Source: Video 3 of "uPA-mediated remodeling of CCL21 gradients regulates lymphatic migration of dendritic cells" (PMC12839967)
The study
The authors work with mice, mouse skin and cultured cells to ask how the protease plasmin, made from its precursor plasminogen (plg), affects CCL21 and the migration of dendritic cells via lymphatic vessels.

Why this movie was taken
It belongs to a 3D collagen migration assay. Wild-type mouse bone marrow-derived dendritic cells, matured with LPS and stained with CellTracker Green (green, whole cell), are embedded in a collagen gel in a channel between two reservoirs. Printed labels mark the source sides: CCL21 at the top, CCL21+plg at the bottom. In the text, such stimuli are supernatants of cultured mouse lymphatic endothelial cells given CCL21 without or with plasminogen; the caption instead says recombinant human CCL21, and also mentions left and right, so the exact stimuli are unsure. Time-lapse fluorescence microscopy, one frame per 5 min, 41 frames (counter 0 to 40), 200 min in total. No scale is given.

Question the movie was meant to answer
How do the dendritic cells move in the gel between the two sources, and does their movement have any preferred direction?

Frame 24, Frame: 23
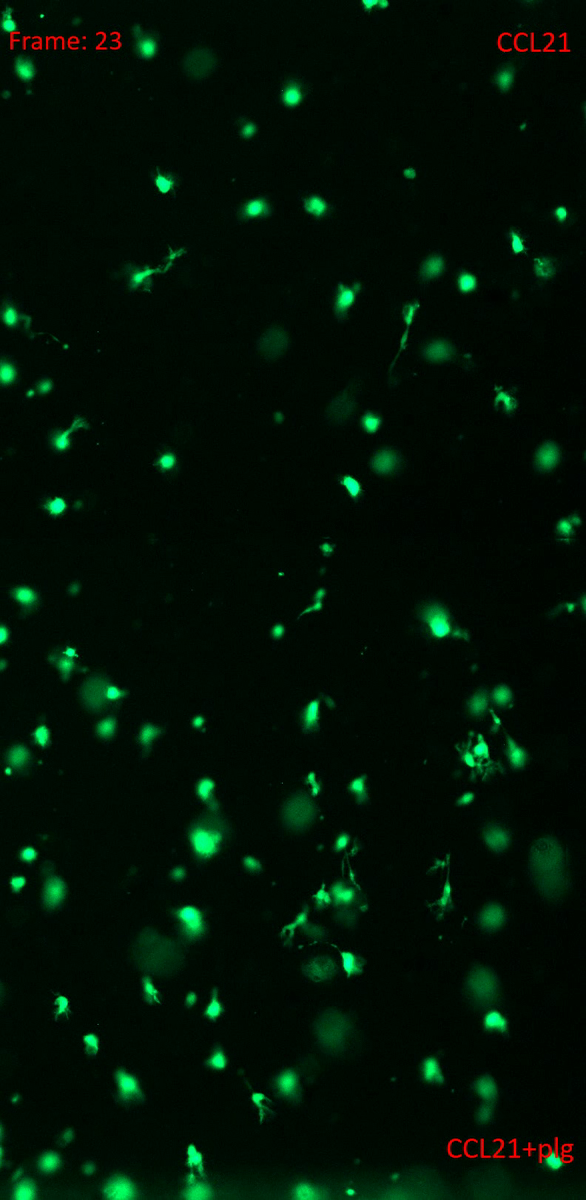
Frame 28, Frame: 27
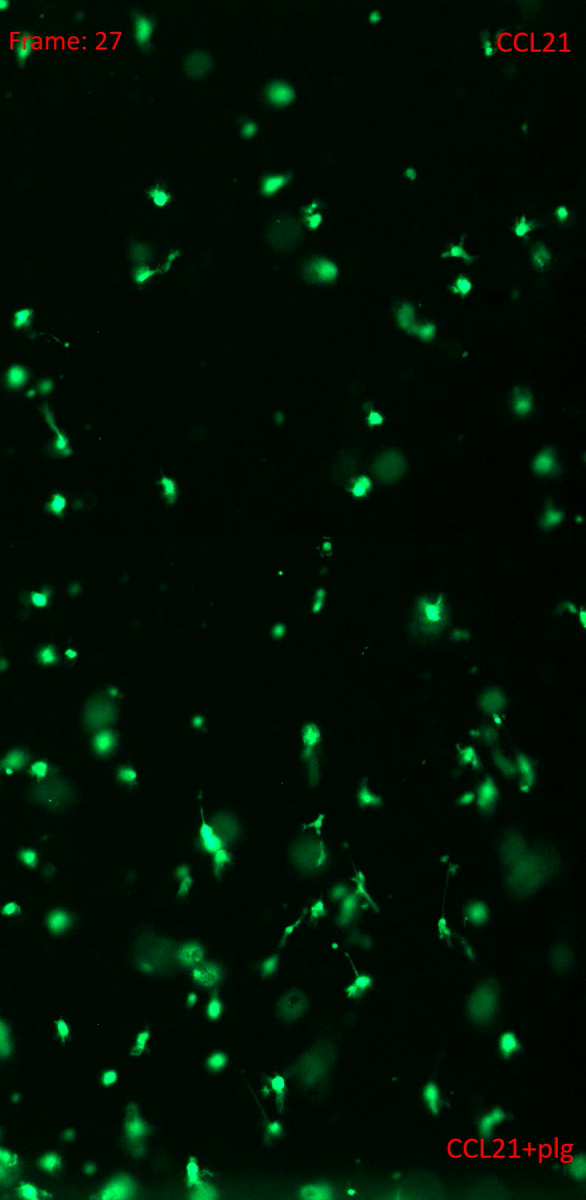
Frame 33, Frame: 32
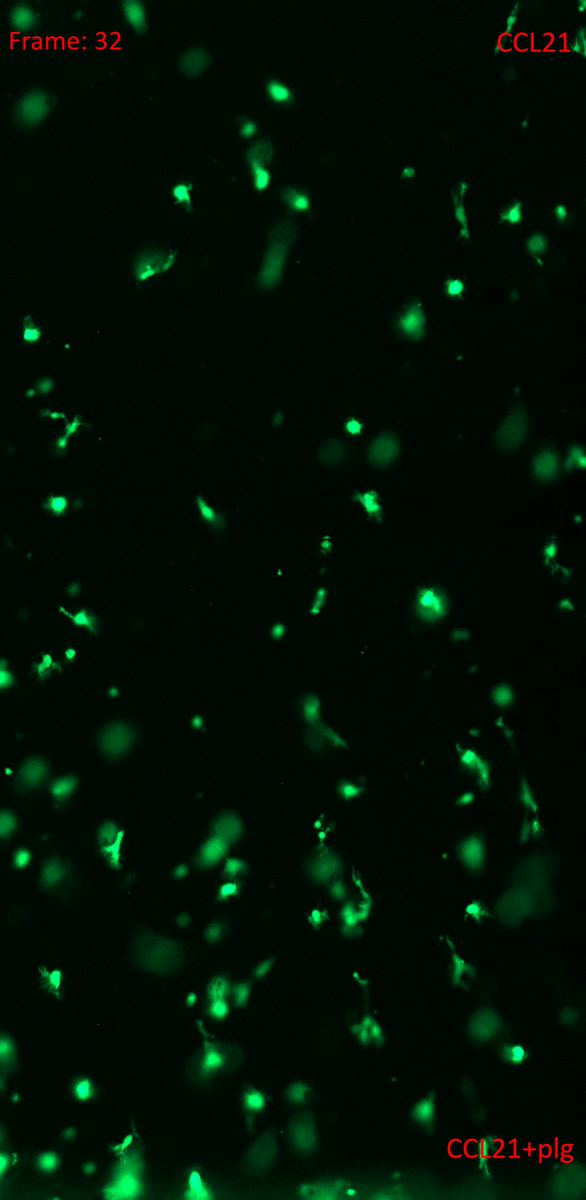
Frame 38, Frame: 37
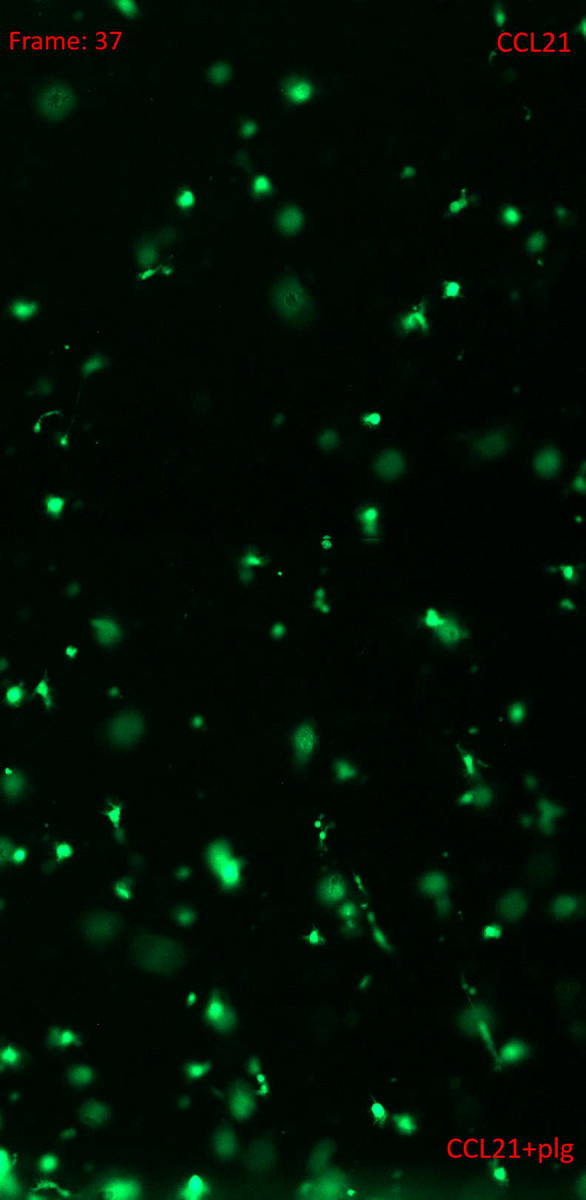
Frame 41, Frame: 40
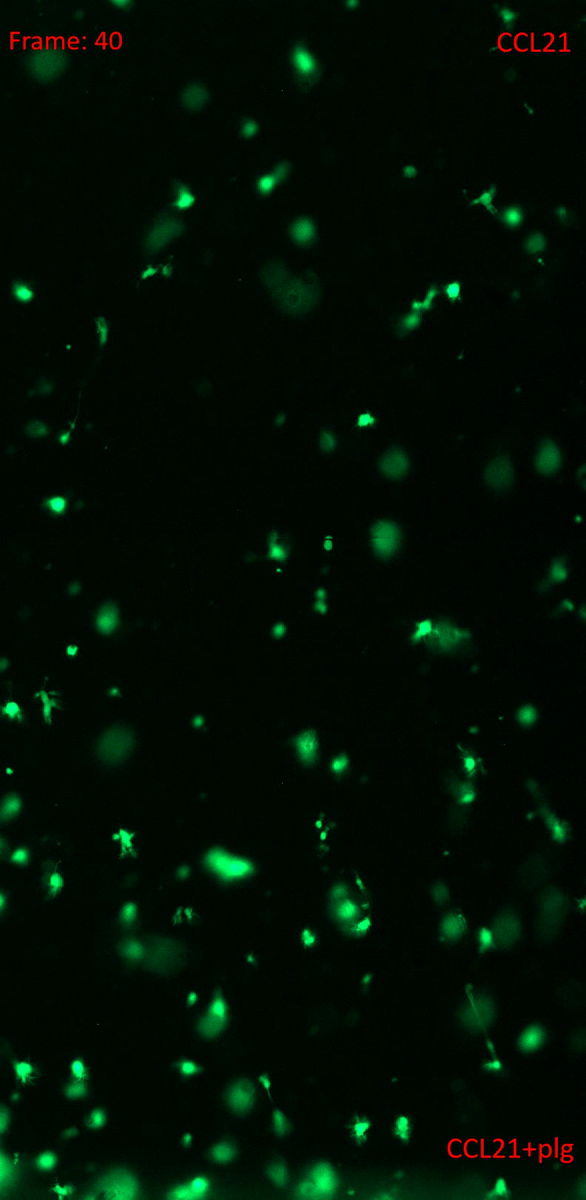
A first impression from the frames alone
A moving branched cell or process arrests and becomes a fixed chain of beads. Seen: a small body with branched limbs shifts toward CCL21+plg between clock 23 and 27, stops, becomes lumpy over clock 28 to 30, and by clock 32 is a few separate bright beads that keep their pattern to the end. Inference: this could be apoptotic fragmentation, pearling of a stretched membrane tube, or a stranded process left by a body that moved into the blurred cell beneath. The change from motile to beaded takes only about 20 to 30 min, and neighbouring dendritic cells do not visibly clear the beads.

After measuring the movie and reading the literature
One crawling dendritic cell breaks into fixed beads
In a collagen gel, one small crawling body, probably a dendritic cell, stops and within about 15 to 20 minutes breaks into bright balls that stay put and keep their dye, which fits ordinary cell death although no death marker was used.

One small body in this collagen gel crawls, stops and falls apart. What cannot be tested comes first: there is no nuclear dye and no death marker, so the cause is inferred. The count is one clear event, with one probable second event lying on a mosaic seam.

The first reader described the event correctly. The body comes into focus around frames 22-23, moves toward the CCL21+plg side at roughly 8-17 pixels per frame, shows changing branches at frames 25-28, slows at frame 29, and by frames 32-33 is two round beads with smaller ones beside them. The beads then hold still to within about 1.4 pixels until the end.

The reader left open apoptosis, pearling of a tube, and a process stranded by the blurred cell beneath. The last is unlikely: the two bodies are separate before they overlap. In a box of fixed size the beads keep about 0.8 of the body's earlier signal, and 18 other objects followed over the same time keep a median of 0.82. Those controls scatter widely, from 0.30 to 1.28, so a modest leak of dye could be missed. Still, most of the visible body ended up in the beads. A thin lower thread did cross the blurred cell and mostly vanished. Elsewhere a cell leaves a rod at frames 31-33, which does not bead.

The most likely cause is ordinary death by fragmentation. LPS-matured wild-type bone marrow dendritic cells die readily, with 60% annexin V and PI positive at 48 h, and dying monocytes form beaded structures that break into apoptotic bodies. The small body at (328,544) that stops at frame 22 and gains a ring of dots fits too, but the seam cuts it.

Two facts leave room for other readings. The body has about 65% of the median cell's signal, so it may be a motile fragment without a nucleus, although about a quarter of in-focus objects are as dim. And it breaks up straight after moving, as in the shattering described in DOCK8 deficiency, yet these cells are wild type. Light damage has no control field. Of 50 objects picked at frame 24, tracking lost 32, so the movie gives no rate of death.

The paper does not mention this. Its gel assay reports only tracked motile cells, and its antibody table lists no death marker. The other movies opened are 2D or in skin and are no real test. The event is a single example of a known kind and says nothing about CCL21 or plasminogen.

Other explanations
1. Motile fragment without a nucleus (cytoplast) that runs down and beads: about 20%. For: flux about 65% of the median cell, fine branches. Against: about a quarter of in-focus objects are as dim, and part of the cell may be out of focus. Not testable without a nuclear dye.
2. Migration-linked shattering or light damage: about 10%. For: break-up straight after movement; repeated exposure. Against: shattering is described in DOCK8 deficiency and these cells are wild type. No unexposed field exists; most objects do not break up, and frame-to-frame mask overlap rises only from about 0.63 to 0.70.
3. Process stranded by the blurred cell: about 5%. For: that cell travels alongside and the lower thread overlaps it. Against: two separate objects at frames 22-24, and the body's signal stays in the beads. A cell near (360,960-1010) does pull away at frames 31-33 and leaves a short rod, which does not bead.
4. Other, including old debris uncovered or focus change: about 5%. Against: the site is clear beforehand and the shape change is followed frame by frame.

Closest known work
Nearest: PMC4490561 (opened): dying monocytes make beads-on-a-string protrusions that break into apoptotic bodies; a plain protrusion turned beaded within 10 min in drug-treated T cells. Same: quick beading, then separate beads, in leukocytes. Differs: there 1-4 um beads on protrusions of an apoptotic cell; here a body that was crawling in collagen itself divides into a few beads.
PMC3458114 (opened): LPS-matured mouse bone marrow dendritic cells die spontaneously. Same cell type and stimulus; the passages read show no live imaging in gel.
PMC13314484 (opened, a check, review): migration-linked shattering (cytothripsis) in DOCK8 deficiency. Differs: mutant cells, mainly T cells. Its source PMC10478007 could not be opened.
PMC10563152 (opened): detects apoptotic bodies in 5-min time-lapse; 70% of its events were not detected by annexin V.
Left as new: only the setting, one example of a crawling dendritic cell breaking up in a 3D chemotaxis gel.

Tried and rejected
Ten late-appearing fixed dots viewed: most are older round bodies, stationary spiky cells or chance matches; only (328,544) resembles this event. Automatic tracking for a rate failed (32 of 50 lost), so no rate is claimed. Against a precise fade correction: the 18 control ratios range from 0.30 to 1.28, so the test would miss a modest loss of dye; four fixed dots also fade unevenly. A row-jump test did not flag the seam, which is plain by eye at y~537. Flux at frames 29-33 was dropped because the blurred neighbour merges. Clearance by neighbours was not measured; the two main beads are still present at frame 41.

